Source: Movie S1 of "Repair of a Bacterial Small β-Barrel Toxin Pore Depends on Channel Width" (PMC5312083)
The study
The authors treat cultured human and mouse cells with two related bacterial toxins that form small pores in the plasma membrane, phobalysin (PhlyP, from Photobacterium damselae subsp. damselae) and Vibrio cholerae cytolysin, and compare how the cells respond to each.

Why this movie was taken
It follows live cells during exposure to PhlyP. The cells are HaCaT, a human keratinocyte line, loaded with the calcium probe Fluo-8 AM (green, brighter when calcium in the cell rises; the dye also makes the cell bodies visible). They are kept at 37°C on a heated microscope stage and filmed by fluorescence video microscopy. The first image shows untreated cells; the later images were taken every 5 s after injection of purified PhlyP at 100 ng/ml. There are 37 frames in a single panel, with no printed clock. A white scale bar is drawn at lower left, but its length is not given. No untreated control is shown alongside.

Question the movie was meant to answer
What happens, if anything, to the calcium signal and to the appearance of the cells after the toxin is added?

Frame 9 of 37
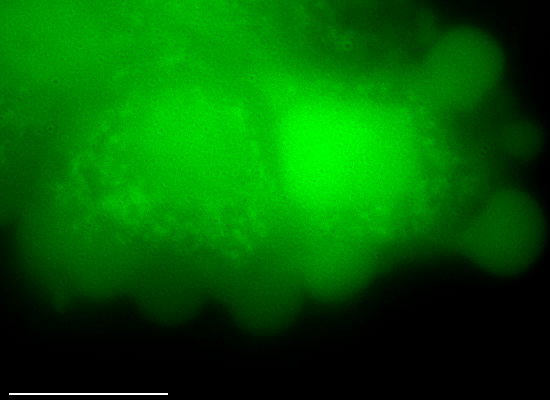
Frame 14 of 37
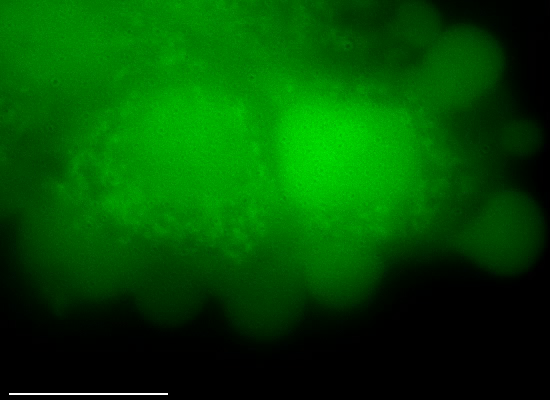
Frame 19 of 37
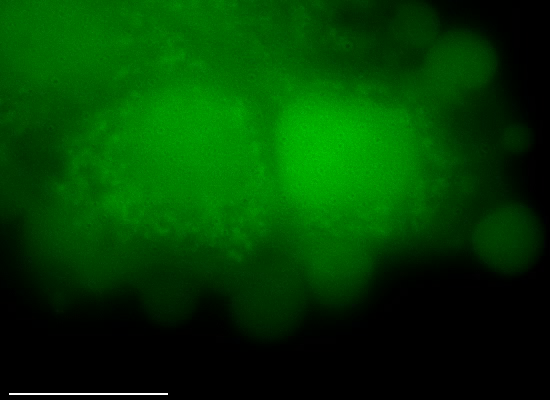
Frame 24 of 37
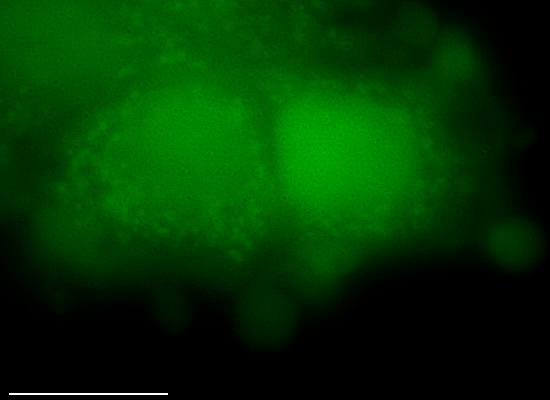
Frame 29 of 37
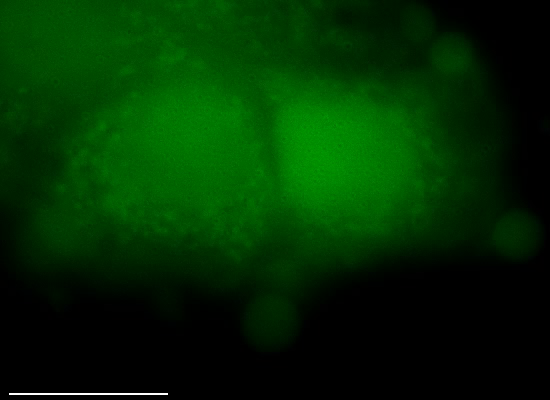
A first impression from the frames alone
Blebs made at the same time meet opposite fates: broad bulges flatten, while others neck into spheres that outlast the cell's recovery. Seen: blebs appear within about 15-20 s of each other. The end cell's dome and the neighbour's broad corner bulge then sink into the margin, while three blebs become near-spheres that remain to the last frame. The lower corner bleb has a visible neck by frames 8-10, long before retraction. The bleb near the contact starts as a broad dome and becomes round only as the cell-side margin recedes around frames 20-25. Known: in ordinary blebs a rebuilt actomyosin cortex drives retraction. Inference: cortex that contracts at the neck rather than over the whole dome could isolate a bleb that has lost its own cortex or become loaded with pores, plugging off damaged membrane instead of resorbing it. Initial neck width may bias this fate but is not sufficient, since the bleb near the contact began broad.

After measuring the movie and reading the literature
Toxin blebs shrink by degrees, not two fates
After the toxin makes two skin cells balloon at their edges, all five balloons that could be sized shrank, and since some with narrow bases vanished while others left round remnants, they form a graded series and do not split into two opposite fates.

First, what went against me. I had written that three spheres come loose together. A second tracker finds the rise in motion in 1 of 3 persistent spheres, the lower corner one; the upper is supported by two of three methods, and the contact sphere by template shifts only, mainly while it is still rounding up. A further round bleb at the top edge, which I had missed, stays still. I also withdraw the statement that blebs do not jitter under blebbistatin: the measure fails there on a synthetic 4 px shift.

What stands is this. PhlyP makes two keratinocytes balloon at their margins within about 10-15 s of one another. Two broad bulges flatten and three spheres remain, as the first reader saw. But the remaining spheres are not spared: 5 of 5 blebs whose radius could be fitted shrank, and the three survivors fell from 45 to 23, 38 to 21 and 42 to 25 px, some 80-87% of volume if spherical. Two narrow-based blebs, left out by the first reader, vanish or nearly so. A round body emerges where one of the two flattened bulges sank; at the other it is only suggestive. In these two cells, then, base shape does not separate the survivors from the vanished. The contact bleb's base does narrow from 137 to 51 px, so the reader's late rounding is right.

The cause is untested. No cortex, myosin, annexin or toxin is labelled, and I cannot say that any neck is closed: dye content is undecided, and the moving sphere is confined. The step directions of the spheres are unrelated, which argues against shared flow. 'Recovery' is also unproven, since the calcium-dye signal ends below its start and the paper's population trace, at higher dose, stays up.

In Movie S2, with blebbistatin, blebs look smaller and stay broad-based, but dose, preparation and focus differ.

The paper already says that the blebs are dynamic, some appear to detach, and blebbistatin stalls this. It argues against a major role for blebbing in recovery, and toxin oligomer was in the finest pellet with or without the drug. The nearest other paper opened, PMC6420883, says most large toxin blebs retract and some are released. What is left as new is small: bleb sizes over time, and two necked blebs that vanish, from one movie. An ordinary, largely reported result.

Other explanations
(a) First reader's two fates with damage quarantined by neck contraction: 2 narrow-based blebs vanished and the survivors lost most of their volume; no label of cortex or toxin; 7%. (b) At least one sphere fully severed, as the authors suggest: lower sphere moves, but its mean-square displacement is 32, 71, 86, 29 px2 at lags 1, 2, 4, 8, so it is confined (tethered, adherent, or limited by the frame edge); upper rises 20 to 85; 30%, compatible with the best explanation. (c) Focus or projection: cell texture is fixed; could hide a neck; 7%. (d) Medium flow moving loose spheres: step vectors are uncorrelated between spheres (0.21, -0.07, -0.20; all p>0.25), which speaks against shared flow, though with 12 steps only; 5%. (e) Pressure or osmotic loss rather than myosin drives shrinkage: not separated; 25%, overlaps. Dye test of neck closure came out undecided: signal per radius relative to cell 8.8 to 11.0 contact, 11.2 to 12.3 lower, 16.4 to 16.2 upper.

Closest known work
PMC5312083 (source, opened): same movie and the mixed outcome. Nearest other paper: PMC6420883 (review, opened): most large toxin blebs retract, some cell types release micron-sized blebs, clogging may isolate damage in blebs; it covers other toxins and gives no per-bleb measures in the passages read. PMC3931818 (opened): streptolysin O blebs with thin necks and annexin A1 cycling; different toxin and cell. PMC5133614 (opened): blebs pinched off by melanocytes, Rho needed; no toxin. PMC12847973 (opened): reference list only. PMC10753850 (opened, no match). Babiychuk 2011 PMC3131879 and Keyel 2011 PMC3124372 not available, so untested. PMC4632591 abstract only. Left as new: only the per-bleb sizes and the two necked blebs that vanish.

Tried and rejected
Shared jitter onset in three spheres: failed the second tracker (1 of 3). Movie S2 as a no-jitter control: withdrawn, template measure blind to a synthetic 4 px shift there and the tracker unreliable at its low contrast. The same fixed-box measure does find movement in the main movie's spheres. Common flow: not found. Dye ratio for neck closure: undecided. Free diffusion: no scale calibration. End dome circle fits failed (residual up to 8 px), margins used; neighbour dome fits at frames 28, 30, 35 unstable; lower sphere fits at 24-25 have 3.5-4.5 px error.

